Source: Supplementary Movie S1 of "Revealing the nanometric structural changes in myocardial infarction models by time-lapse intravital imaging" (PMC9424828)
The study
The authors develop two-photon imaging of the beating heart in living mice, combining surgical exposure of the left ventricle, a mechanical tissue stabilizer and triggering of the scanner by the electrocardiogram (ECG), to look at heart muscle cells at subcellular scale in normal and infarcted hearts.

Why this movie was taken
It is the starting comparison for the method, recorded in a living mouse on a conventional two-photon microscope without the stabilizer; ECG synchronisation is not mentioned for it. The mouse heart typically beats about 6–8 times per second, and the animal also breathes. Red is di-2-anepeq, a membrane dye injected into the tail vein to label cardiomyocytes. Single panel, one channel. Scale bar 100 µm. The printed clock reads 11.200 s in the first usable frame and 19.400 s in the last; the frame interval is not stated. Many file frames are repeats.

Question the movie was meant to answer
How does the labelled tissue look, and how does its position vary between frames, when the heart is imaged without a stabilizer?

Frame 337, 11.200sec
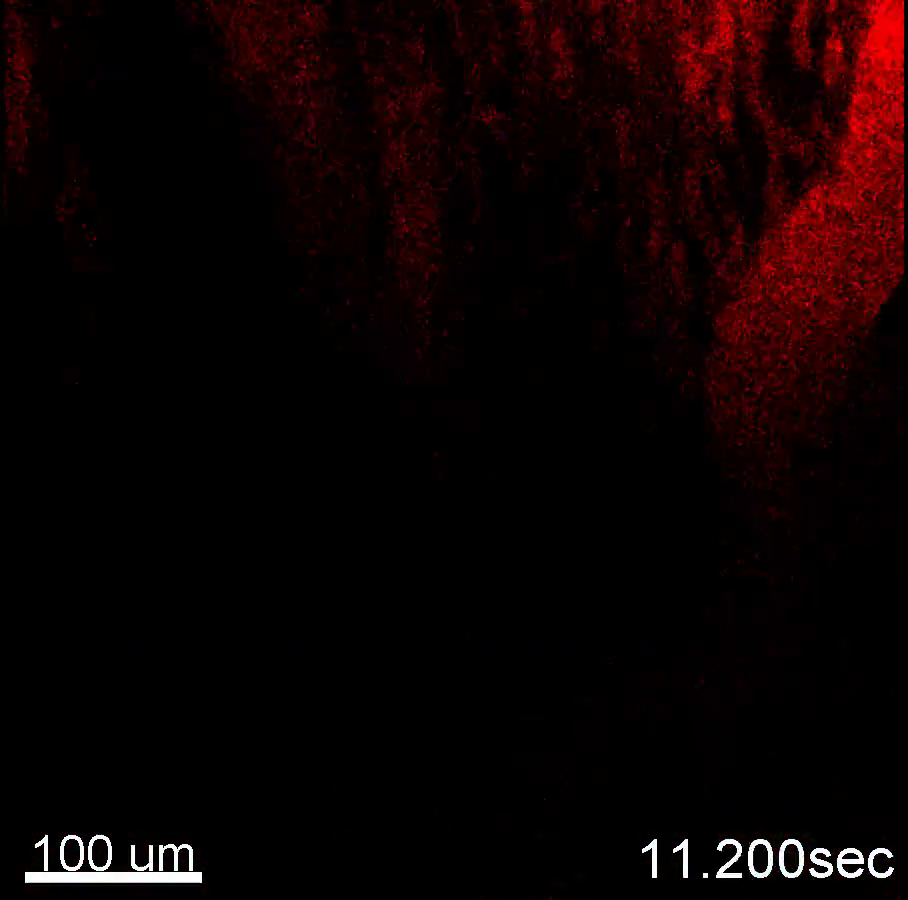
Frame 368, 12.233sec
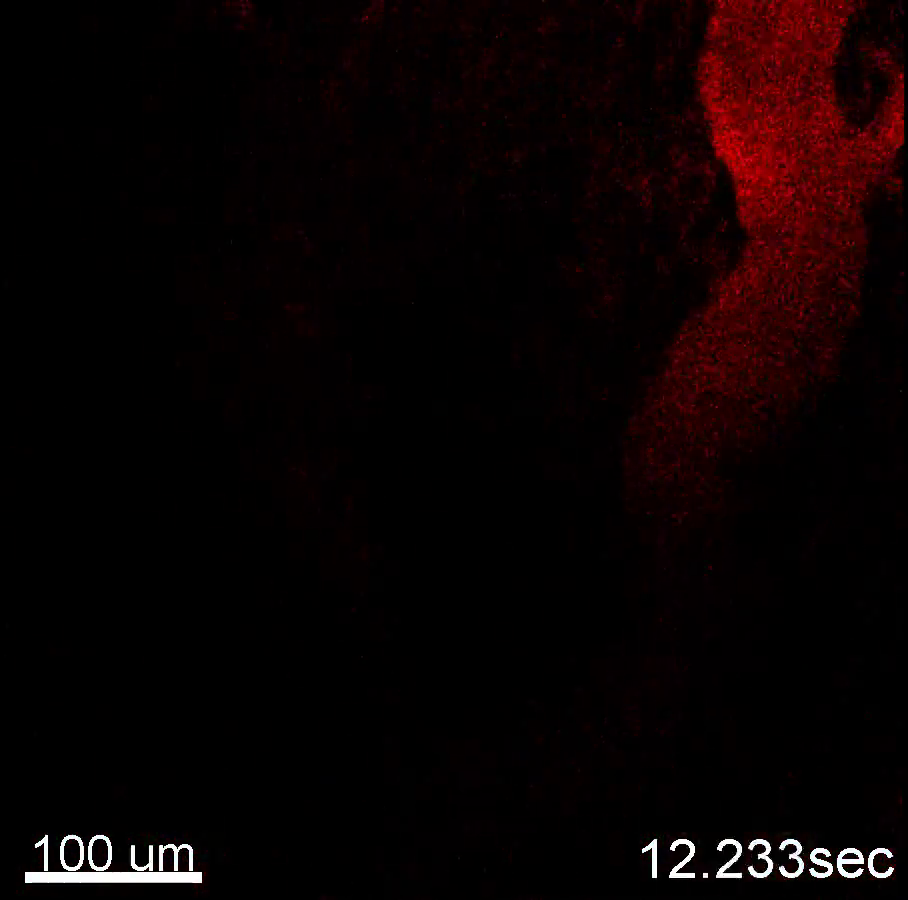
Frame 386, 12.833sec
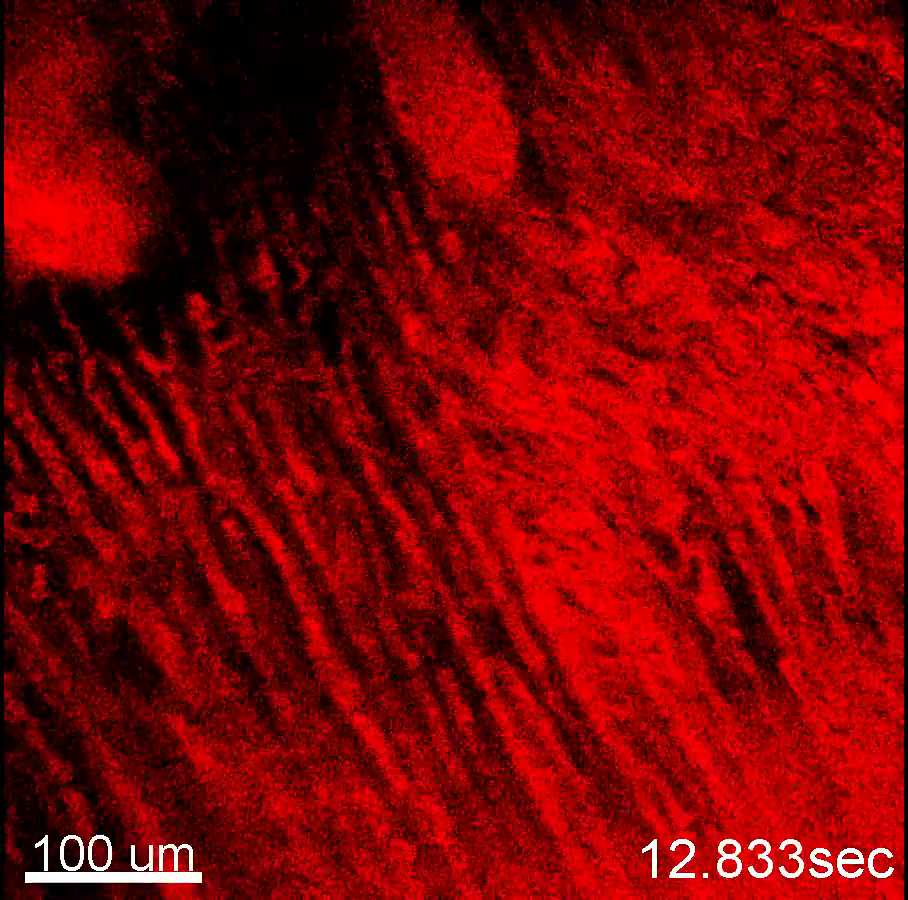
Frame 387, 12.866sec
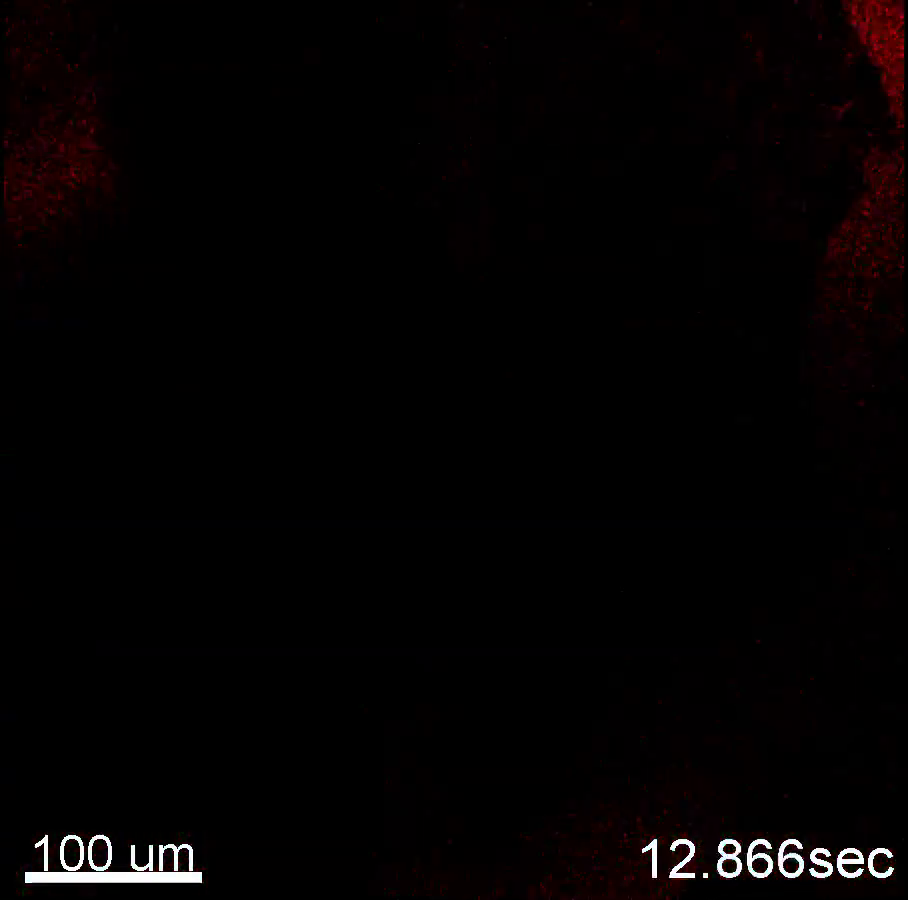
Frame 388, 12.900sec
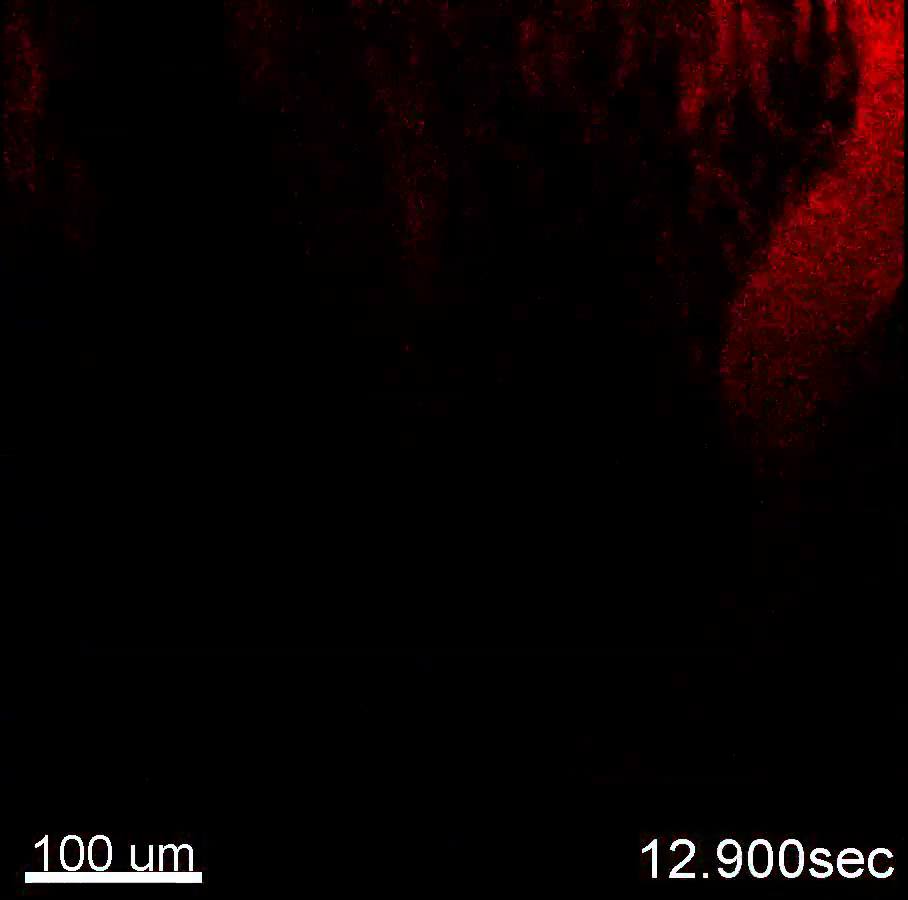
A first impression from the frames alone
The quick motion slows more than twofold within a few seconds, passing through roughly a doubled period. Losses recur every 0.13–0.17 s up to about 13 s, about 0.2 s near 14.1 s, about 0.32 s near 15 s and about 0.38 s by 17–18 s. The intermediate 0.2 s and final 0.38 s favour progressive slowing, but the step to near twice the original period could also reflect 2:1 conduction or mechanical alternans with an unseen weak beat. Such a change would mean the heart itself was not in steady state during the comparison movie. The cause cannot be read from the frames.

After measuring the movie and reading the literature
A mouse heart suddenly slows during filming
In one 20-second film of one living mouse's exposed heart, the visible beat holds near 7 per second, drifts to about 6, then within about a second falls to roughly 3 and settles near 2.5 per second, for a reason the film cannot show.

An exposed mouse heart, filmed as the "before" case for a new microscope method, did not stay in one state. This is one movie, one heart and one event. No ECG accompanies it, so the electrical rhythm and the cause are untested, and a large excursion covers part of the moment of change.

The file holds all 20 s at 30 frames per second, including 11 s of baseline the first reader did not see. For 8 s a branching vessel disappears and returns at 7.0-7.15 Hz, about 425 beats per minute. From about 9 s the rate falls smoothly, reaching 5.96 Hz at 13-14 s. Then the fast line in the spectrogram ends; five intervals average 0.29 s and the last seven 0.40 s, or 2.5 Hz. So the first reader's slowing is real, larger than stated (2.8-fold), and is a gradual decline plus a step. A caution: only two of those last seven intervals are clear of excursions.

Repeated frames, bleaching and clock error do not explain it. Could an unseen beat survive? Artificial beats were added to nine late cycles. In the three longest clean ones, full-strength beats would almost always be seen (11/12, 6/7, 7/8 positions), and none is there. Weak beats are another matter: those at 20-30% strength are often missed, two of nine cycles show a small second rise (9% and 17% of an early beat), and a bump follows three of six excursions. A fixed 2:1 pattern still fits poorly, since the first slow intervals are 1.6 times the last fast ones and the last are 2.8 times the original. Variable block or an escape rhythm remains open.

The large excursions, probably breaths, recur every 0.83 s over 21 onsets, then twice at 1.2 s. If real, this favours general depression or a vagal reflex. In mice, driving ventricular sensory nerves lowers heart and breathing rate together; a related dye slows isolated hearts. Neither cause is shown here.

The paper does not report the event and none of Figures 1-4 plots it. It does plot shortening at 60-420 bpm. Supplementary Figure S4a uses this movie's first four frames under the label "stabilizer", while the movie is captioned "without". None of four other opened movies shows slowing, but none is a replicate.

Practical meaning: later frames of this comparison movie come from a slowed heart and should not stand for ordinary motion. Bradycardia in such surgery is ordinary; interest is modest.

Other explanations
1. Fixed 2:1 conduction or mechanical alternans over the rhythm present just before the step, about 15%. For: abrupt; 0.40 s is 2.0-2.3 times the last fast intervals; weak secondary rises exist and beats below about 30% strength would often be missed. Against: first slow intervals (mean 0.29 s) are only about 1.6 times the last fast ones; 0.40 s is 2.8 times the original, so the hidden rate would also have to change. Frequency was already falling before the step.
2. Variable AV block, or sinus pause with a lower escape rhythm, on top of sinus slowing: about 35% as the form of the bradycardia (a subtype, not an alternative to it). For: intervals 0.20-0.53 s, then regular 0.40 s. Against: those intervals are mixed with excursions; atria not seen.
3. Fast beats hidden because tissue left the visible depth, about 10%. For: resting brightness falls strongly after 17 s, and some late cycles have poor detection power. Against: the step is at 14-15 s, and clear slow cycles follow at frames 490-505 and 519-529.
4. Sampling alias, repeats or wrong clock, under 5%.
5. Cooling alone, under 5%: too sudden (established knowledge); a 37 C pad is described.

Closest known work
Nearest in kind: PMC10632149 (opened): driving ventricular vagal sensory fibres in mice lowers heart rate, blood pressure and breathing rate together. Same: joint fall of heart and breathing rate. Differs: optogenetic trigger, closed chest (inference), physiology recorded.
PMC8222999 (opened): di-4-ANEPPS, a related dye, slows spontaneous rate in isolated rabbit hearts, and it cites AV block in stained rat and mouse hearts. Differs: isolated hearts, other dye.
PMC6079295 (opened): multiphoton imaging of the ventilated mouse heart with ECG; rate stable, about 5 Hz. Differs: no slowing.
PMC9424828 (source, opened): shortening at 60-420 bpm, no transition.
PMC13273852 (search abstract only): hypoxic bradycardia in apnoeic pigs.
Left as new: only that one such slowing is present, unreported, in this published comparison movie.

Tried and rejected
Repeated frames (17 late dark pairs only); clock error; bleaching. Full-strength hidden beats, tested by injection: rejected in 3 of 3 well-powered cycles; weak ones not rejected. Brightness minima alone gave false intervals where excursions saturate, so steep upstrokes were used. Fork positions were dropped in near-black or surface frames, where matching jumps. One script stopped with an error; the remainder was rerun. Video2 gives events every 12-14 or 25-26 frames without a clock, so no rate was taken. The earlier idea that the slow bright phase is nearly still was too strong: the fork moves 12-20 µm in some (frames 446-450, 491-500).

